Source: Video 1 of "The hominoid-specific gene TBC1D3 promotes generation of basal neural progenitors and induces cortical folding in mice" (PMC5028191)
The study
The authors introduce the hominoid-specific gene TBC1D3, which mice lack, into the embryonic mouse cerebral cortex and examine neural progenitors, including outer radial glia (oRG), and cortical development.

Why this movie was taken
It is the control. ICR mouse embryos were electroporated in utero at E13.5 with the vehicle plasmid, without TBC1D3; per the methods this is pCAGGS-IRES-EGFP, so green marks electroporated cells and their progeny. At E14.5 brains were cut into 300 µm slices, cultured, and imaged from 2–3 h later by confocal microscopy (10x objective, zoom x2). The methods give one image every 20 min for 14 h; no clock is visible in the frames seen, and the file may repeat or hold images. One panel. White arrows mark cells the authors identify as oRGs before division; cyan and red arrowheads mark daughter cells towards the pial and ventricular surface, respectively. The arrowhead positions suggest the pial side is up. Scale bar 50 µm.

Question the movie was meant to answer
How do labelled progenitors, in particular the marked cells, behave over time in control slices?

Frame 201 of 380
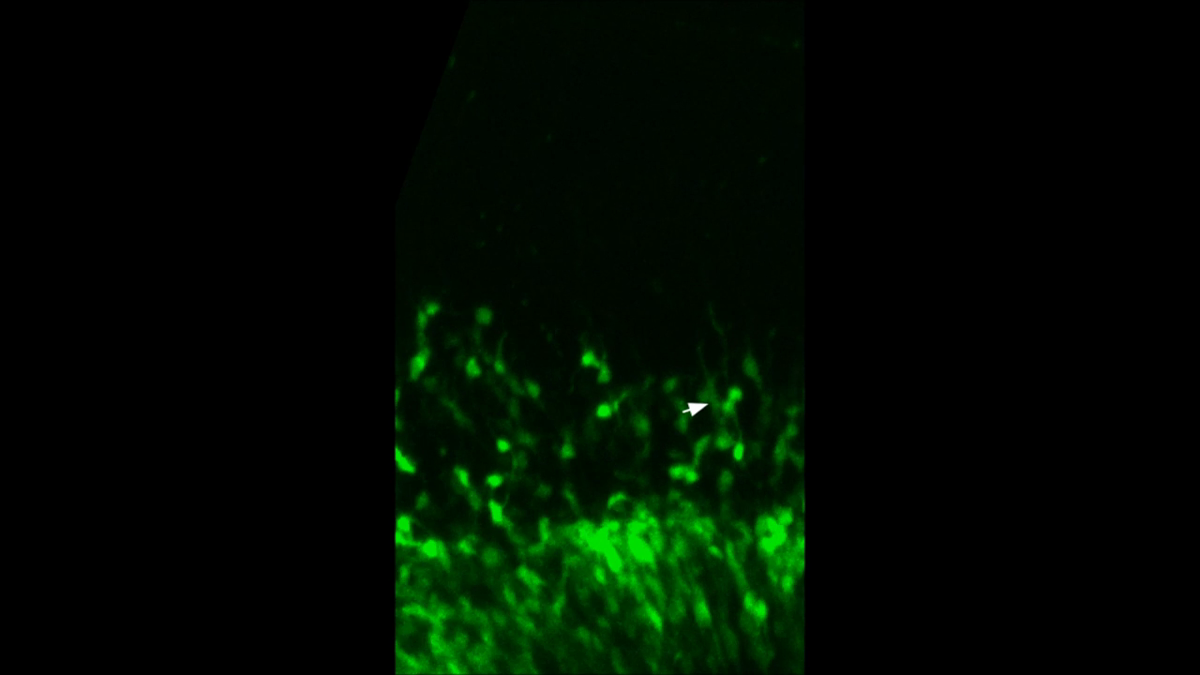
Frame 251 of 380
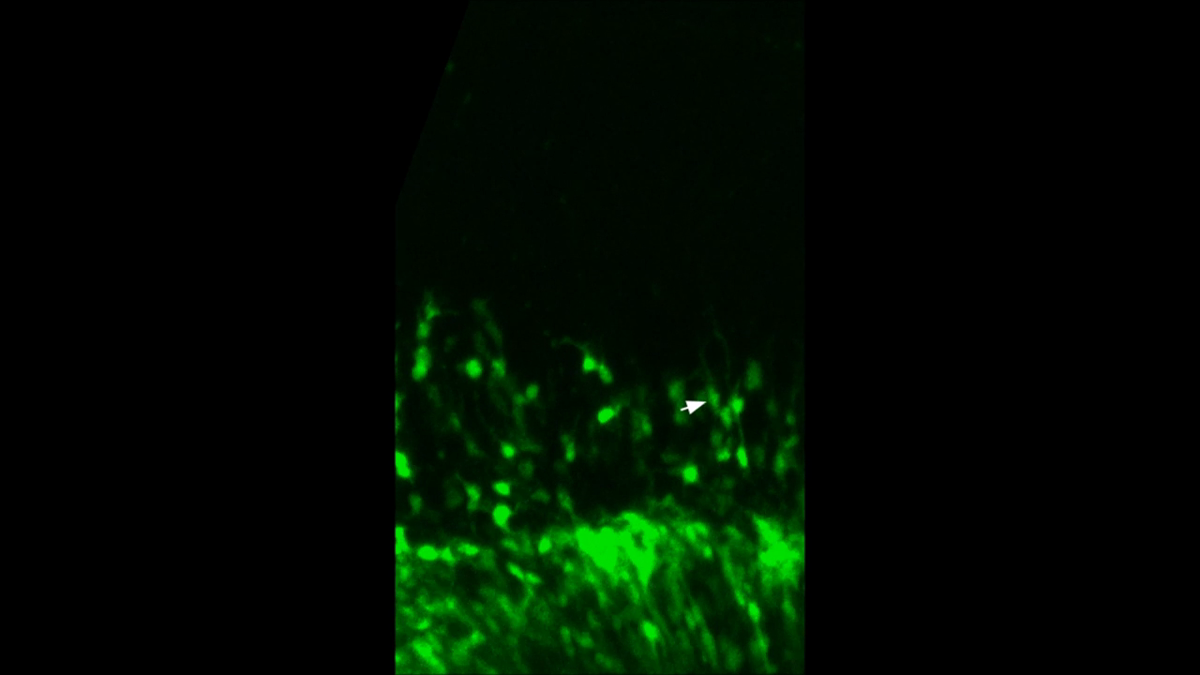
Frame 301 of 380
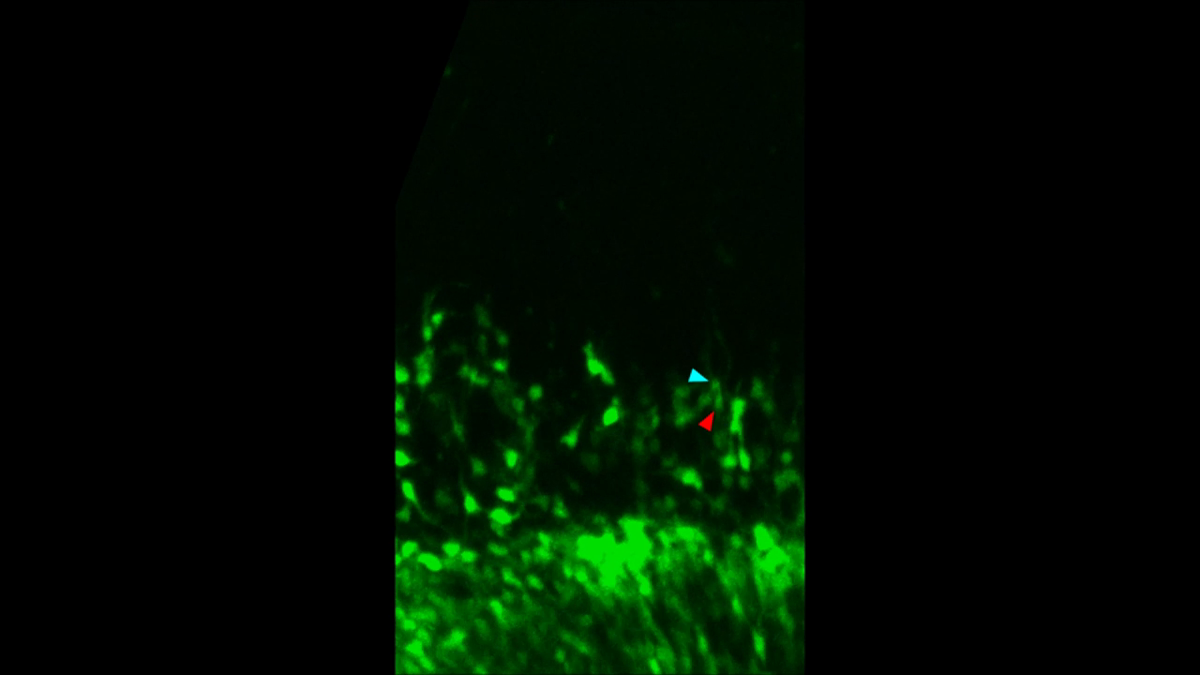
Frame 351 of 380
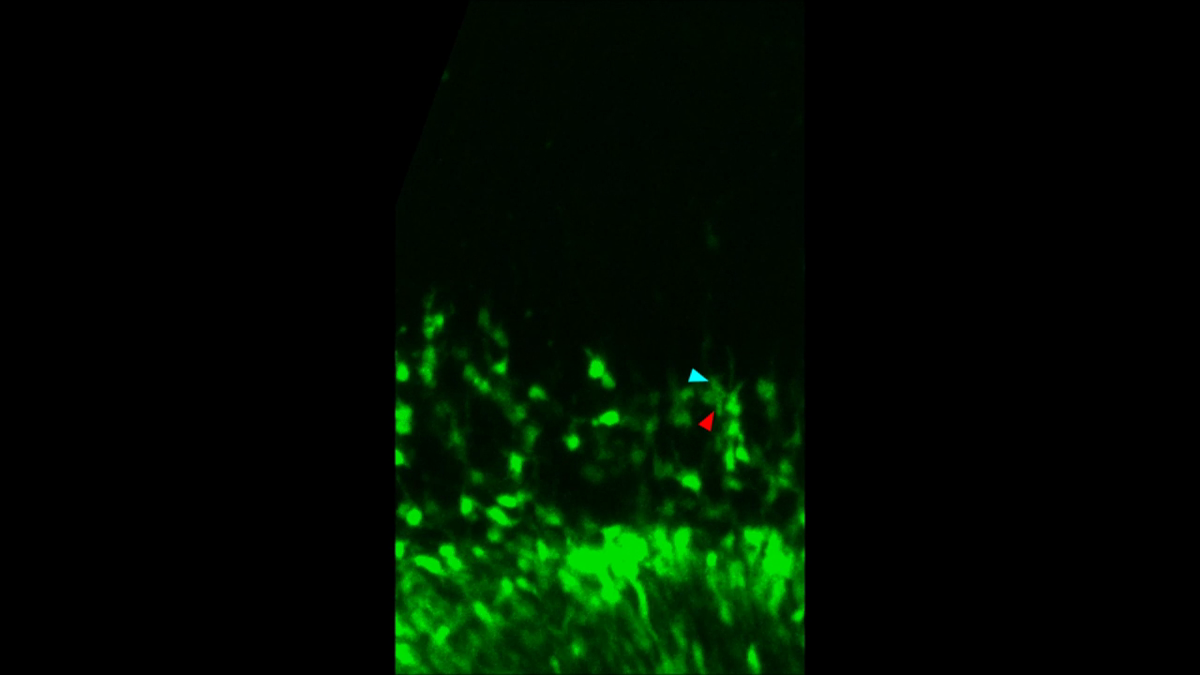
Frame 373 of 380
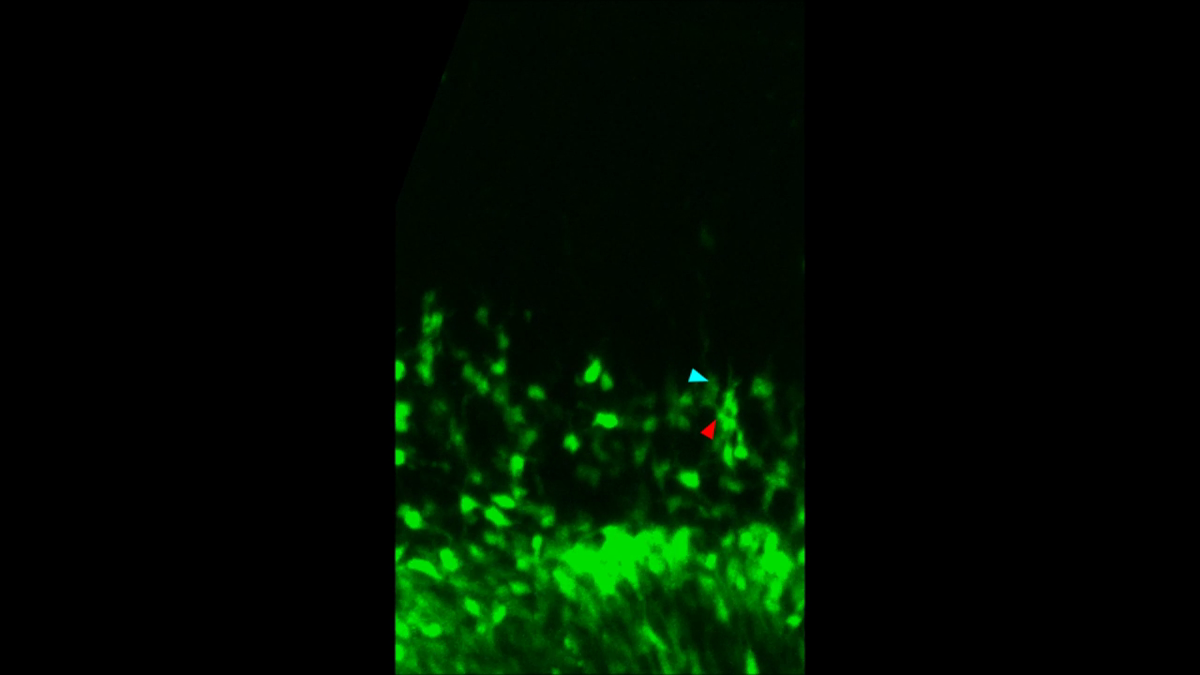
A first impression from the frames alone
A faint body runs ahead of all other labelled cells toward the pia, then stops, at about the time the marked cell divides. Seen: a dim, soma-sized spot is barely visible at the image held around frame 298, lies further pialward at 301 and further again by 319, then keeps almost the same position to frame 373. The early position is the least certain. By the scale bar, the shift is roughly 20-25 µm in about two images (nominally 40 min), against the ventricular drift of the labelled cells, and the spot ends about 85-90 µm pialward of the pial arrowhead. The notes call this tissue unlabelled and do not mention the spot. Established: locomoting neurons and translocating somata move in bursts along radial fibres. Inference: this could be a neuron or translocating progenitor that has escaped the scattered zone, or a swelling moving along a radial fibre, possibly the fibre above the marked cell. If it is the marked cell's own fibre, cargo or a varicosity travelling up it around division would be unusual. Its dimness could reflect depth, low plasmid dose or a thin structure. It may also have risen into focus.

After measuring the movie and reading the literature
A faint body runs toward brain surface, stops
In the control slice, one faint cell-sized body (1 event in 1 control movie) leaves the crowd of labelled cells, moves about 77 µm towards the brain surface in five image intervals (nominally 100 minutes) and then stays put; it is most likely an ordinary fast-migrating young cell, though its identity was never marked.

What is untested comes first: no marker, nuclear label or z-stack is available, so the identity of this body, its parentage and what drives it are inferred. The count is one body in one control movie.

What is seen is firm. The video is 38 images, each held for ten frames. With contrast stretched, the body can be followed further back than the first reader could see. It appears above a bright cell at the right of the scattered zone at image 27 (frame 261), is separate at image 28, and moves 12-19 µm per image until image 32 (frame 311): about 77 µm net in nominally 100 min. It then moves no more than 2.3 µm per image to the end. Its peak is 28-52 times the background noise. Slice drift is below one pixel per image, against 20-31 pixels for the body.

A swelling carried up the marked cell's fibre is unlikely. The body starts 25-30 µm to the side and slants across to finish roughly above that fibre, and it is cell-sized. Signal in the gap below it is mostly near background, though weak signal appears in some late images. The run begins four images before the daughter arrowheads and ends one after; with one event of each, the coincidence carries no weight.

The best explanation is ordinary: a young neuron, or translocating basal cell, making one fast radial burst (about 70%). Reviews describe rapid somal and terminal translocation towards the pia, and a rapidly exiting mouse population uses somal translocation. Against this, published intermediate-zone averages are 5-7 µm/h; they are long averages, but I found no matching burst speed in the papers opened, and no leading process is resolved.

An oRG jump before division is the main rival. Speed and distance fit a published definition that also requires rounding and normally division. A marked cell in Video 2 does jump, round and divide. Here the body grows somewhat rounder and brighter after stopping, but stays elongated and undivided for the seven remaining images. Its birth is also open: a cell just below rounds at image 24 and lengthens before the body emerges, but the body is about four times dimmer than the cell left behind, and passing behind it would look the same. Engulfed GFP in microglia cannot be excluded.

Video 2 showed no convincing counterpart, but it is a dense TBC1D3 field where the linker fails. A shuffled null gave equally long runs, so no significance is claimed. The paper does not mention or plot the event.

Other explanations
1. Cargo or varicosity on the marked cell's own fibre: about 3%. Against: starts near x=760 px while the paired fibres lie at about 700-730 px; size about 16 x 7 µm; between body and fibre (y 258-264) signal is mostly near background. Speaking for it: the end position lies roughly above that fibre, and weak signal (2-3 levels, control mean about 1) appears in that gap in some late images (37-38).
2. oRG mitotic somal translocation, division later or outside the movie: about 13%. For: distance and speed exceed a published criterion (at least one cell diameter, 20 µm/h); partial rounding and brightening after the stop; the author-marked cell in Video 2 jumps about 28 µm in two images, rounds and divides (1 cell, read by eye). Against: that criterion also requires rounding and cytokinesis or a prolonged rounded state; here 0 divisions in the 7 images at rest, axis ratio still 1.5-2.2.
3. Upper daughter of a basal mitosis: about 15%, an origin compatible with the best explanation. For: a cell at (754,375) rounds in img24, lengthens in img25-26, and the body appears above it in img27; local signal rises at img24 and falls after img27. Against: peak about 20 against 84 for the cell left behind at img28; passing behind it gives the same pictures.
4. Microglia or another cell carrying engulfed GFP: about 8%. No marker; not testable here.
5. Focus change, drift or debris: about 3%. Lateral net shift is 125 px with drift below 1 px per image. A z component is not excluded.
Remainder about 3%: other.

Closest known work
Nearest: PMC5410752 (opened), a review of somal and terminal translocation. Same: soma moves fast towards the pia, then stops. Differs: no matching single track or speed in the passages read. What is left as new: only this one unmarked instance.
PMC3728626 (opened): rapidly exiting population with somal translocation in mouse; population description.
PMC3904877 (opened): control intermediate-zone means 5.3-7.4 µm/h in slices; much slower, averaged over long periods.
PMC7467727 (opened): human oRG MST criterion, at least 20 µm/h with rounding and division; no division here.
PMC4595654 (opened): locomotion review; somal translocation used by early-born neurons.
PMC4227491 (opened): rapid movement of the nucleus into the leading process in early cortex, and a dispute over its role.
PMC6325556 (opened): microglia in electroporated walls; no speed in passages read.
PMC3383999, PMC4844105, PMC3466444 (opened): no usable speed found. Nadarajah 2001 and Tabata 2009 were not opened; cited only through these reviews.

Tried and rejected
Drift as cause: rejected. Body already parked at the final site just before the run: rejected; a weaker signal sat there in img20-22. Continuity with the marked fibre: not shown, but late weak signal in the gap does not exclude contact. Automated linking: a loose version gave many false links; one run returned nothing; the final version gave 1 distinct pialward track of at least 4 steps in the main movie and 0 ventricular-ward, but in Video 2 gave 1 pialward and 6 ventricular-ward links, so it is unreliable there. The frame-shuffled null went against using run length as evidence: shuffles gave 36-71 runs of up to 6-8 steps in the main movie. Shuffling makes every blob look new, so the null is poor, and no significance is claimed; the case rests on the direct images and kymograph. Parent signal budget: fits departure, but cannot separate division from passing behind. Not run: injected-spot sensitivity test in Video 2.

